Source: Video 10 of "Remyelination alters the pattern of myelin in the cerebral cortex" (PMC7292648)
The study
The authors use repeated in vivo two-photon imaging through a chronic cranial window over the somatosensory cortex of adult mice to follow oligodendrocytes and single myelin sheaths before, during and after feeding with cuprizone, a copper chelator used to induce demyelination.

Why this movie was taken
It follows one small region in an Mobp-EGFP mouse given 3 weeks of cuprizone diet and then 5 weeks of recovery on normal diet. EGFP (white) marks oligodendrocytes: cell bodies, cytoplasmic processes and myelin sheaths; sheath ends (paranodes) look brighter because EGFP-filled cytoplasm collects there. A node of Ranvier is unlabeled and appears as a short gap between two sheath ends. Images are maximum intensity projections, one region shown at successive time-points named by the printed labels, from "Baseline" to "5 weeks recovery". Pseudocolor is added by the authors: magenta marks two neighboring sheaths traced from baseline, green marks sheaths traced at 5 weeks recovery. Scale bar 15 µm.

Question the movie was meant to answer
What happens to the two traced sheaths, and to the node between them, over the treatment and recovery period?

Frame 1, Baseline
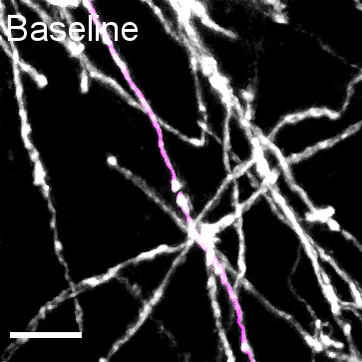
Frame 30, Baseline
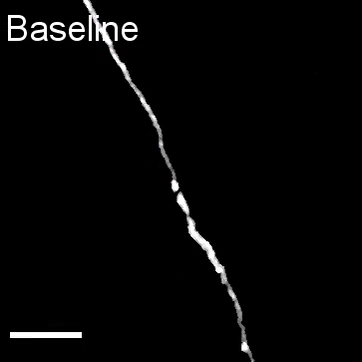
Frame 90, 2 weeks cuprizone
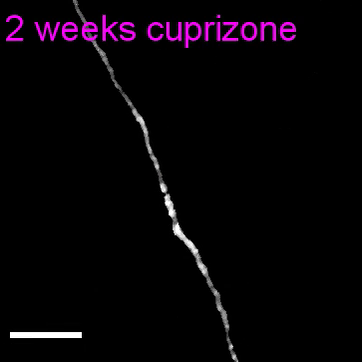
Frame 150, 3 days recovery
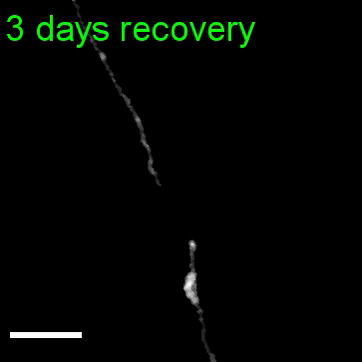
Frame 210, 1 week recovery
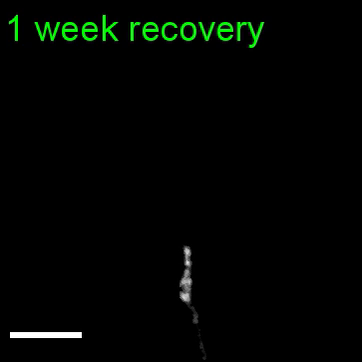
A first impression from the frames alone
The late 'remnant' may belong to the neighboring parallel sheath, not the traced one. Seen: in the unmasked baseline view, a second sheath leaves the crossing at the bend. It runs a steeper course than the traced sheath and sits about 4 µm to the same side by the edge of the field. From 3 days to 1 week of recovery, the remnant starts near that crossing, takes the same steep course and lies about 4 µm to that side of the pre-loss route. The upper sheath stays on its old path at 3 days, so whole-tissue shift does not explain the offset. Inference: the original lower sheath may already have been completely lost by 3 days, leaving part of a different axon's sheath to be traced. That would weaken the notes' account of fragment displacement and of the lower sheath lingering longer than the upper one. A detached fragment or local axon movement remains possible.

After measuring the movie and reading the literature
Late "remnant" is probably the neighboring myelin sheath
In this one example, the last piece of the dying lower myelin sheath shown at 3 to 7 days of recovery follows the course of a separate sheath about 4 micrometers away, so the tracing probably switched to a neighbor, although the depth data that could prove it are not public in the movie.

The test that would settle this, unmasked 3D images at 3-7 days of recovery, cannot be run from the published movie. What follows concerns one sheath.

During cuprizone feeding, two neighboring myelin sheaths on one cortical axon fade together. The movie then shows a short swollen piece, apparently the last of the lower sheath, at 3, 5 and 7 days of recovery, and new sheaths on the old route at 10 days.

At baseline, where all sheaths are visible, a second sheath emerges from the crossing at the bend, drops almost vertically, then runs parallel to the traced sheath about 4 µm to its left. The late piece does likewise: its slope just below the crossing is -0.07, the neighbor's 0.04, the traced sheath's 0.44-0.56. Shape alone is weak: allowed to slide freely, even the known traced sheath fits the neighbor's outline, and farther down the slopes do not differ.

Position is the firmer test, available at one of three time-points. At 3 days the upper sheath survives and can register the image without using the disputed piece. The piece then lands a median 0.36-0.85 µm from the neighbor and 4.1-4.6 µm from the traced sheath, at every vertical shift tried. The same procedure returns the lower sheath to its own route within 0.5 µm in 4 of 4 time-points nearest in time, but fails by 1.6-1.9 µm at 4-5 weeks. The 5- and 7-day pieces match the 3-day one in shape after a shift of 4-5 pixels, nothing more. In Video 8, the only comparable test, a dying sheath stays on its route.

A tracing switch to the neighbor is therefore the likeliest reading, about 82%. That the real lower sheath had gone or become too dim by 3 days is inference. A displaced fragment, or local movement of the axon, remains possible.

The paper text and figures I opened do not mention this. Figure 7A prints the same piece as part of the fate of a single axon and labels it '5 days recovery'; Video 10 labels what looks like the same image '3 days recovery' and shows no upper sheath at 5 days.

Sheath fate was classed from cell connections at baseline and 5 weeks, so the replacement counts need not be affected, and replacement on the original route is supported here at 10 days. What this movie cannot safely show is that the lower sheath outlived the upper, shifted sideways, or when it was lost. This corrects one example and is of modest interest.

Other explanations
1. Detached or retracted fragment of the traced sheath, about 4 µm sideways (about 9%): swelling of damaged myelin is known, but the fragment would have to copy the neighbor's position and bend by chance. The one testable comparison (Video 8, 1 of 1) shows no shift.
2. Temporary local axon or tissue movement (about 4%): at 3 days the upper sheath fits its 3-week course (RMS 1.3 px, shift 3 px) and the lower route is back by 10 days; movement confined to the lower half for a week is not excluded by any image.
3. Third structure, such as an oligodendrocyte process or another sheath crossing in projection (about 5%): still a mis-tracing, not separable without depth.
Whole-field drift (14-20 px occurs) does not explain it: at 1-3 weeks cuprizone both halves move together; at 3 days only the lower object departs.

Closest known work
Nearest: PMC7292648 (source, opened): shows this same sheath as a degenerating traced sheath; what is left as new is only the evidence that the 3-7 day piece is probably another sheath, plus the figure/movie label mismatch. PMC7525521 (opened, keyword passages): single-oligodendrocyte ablation in cortex; pattern restored on continuously myelinated axons, nodes typically displaced; no passage found on displaced fragments or mis-tracing. PMC8346564 (opened, keyword passages): same laboratory, states a tracing error for percent myelination, not a neighbor switch. PMC7618902 (opened, keyword passages): damaged myelin swells, which fits the bulge on either identity. PMC12959408 (opened, keyword passages): sheaths persist and shrink after axon loss, a different injury; no sideways shift in the passages read. No comment on Video 10 found in 4 searches.

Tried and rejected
Shape fit with unrestricted vertical shift: rejected, the known traced sheath also fits the neighbor this way. Upper-sheath registration using rows under the printed label: text contamination, RMS 20-36 px, redone on rows 80-180. Finding the field unmasked in Videos 1, 3, 7: no match. 4-5 week time-points as controls: upper-only registration off by 1.6-1.9 µm. Brightness as identity evidence: display-scaled. Independent registration at 5 and 7 days: impossible, no upper sheath. Unmasked 3D check: data not available.

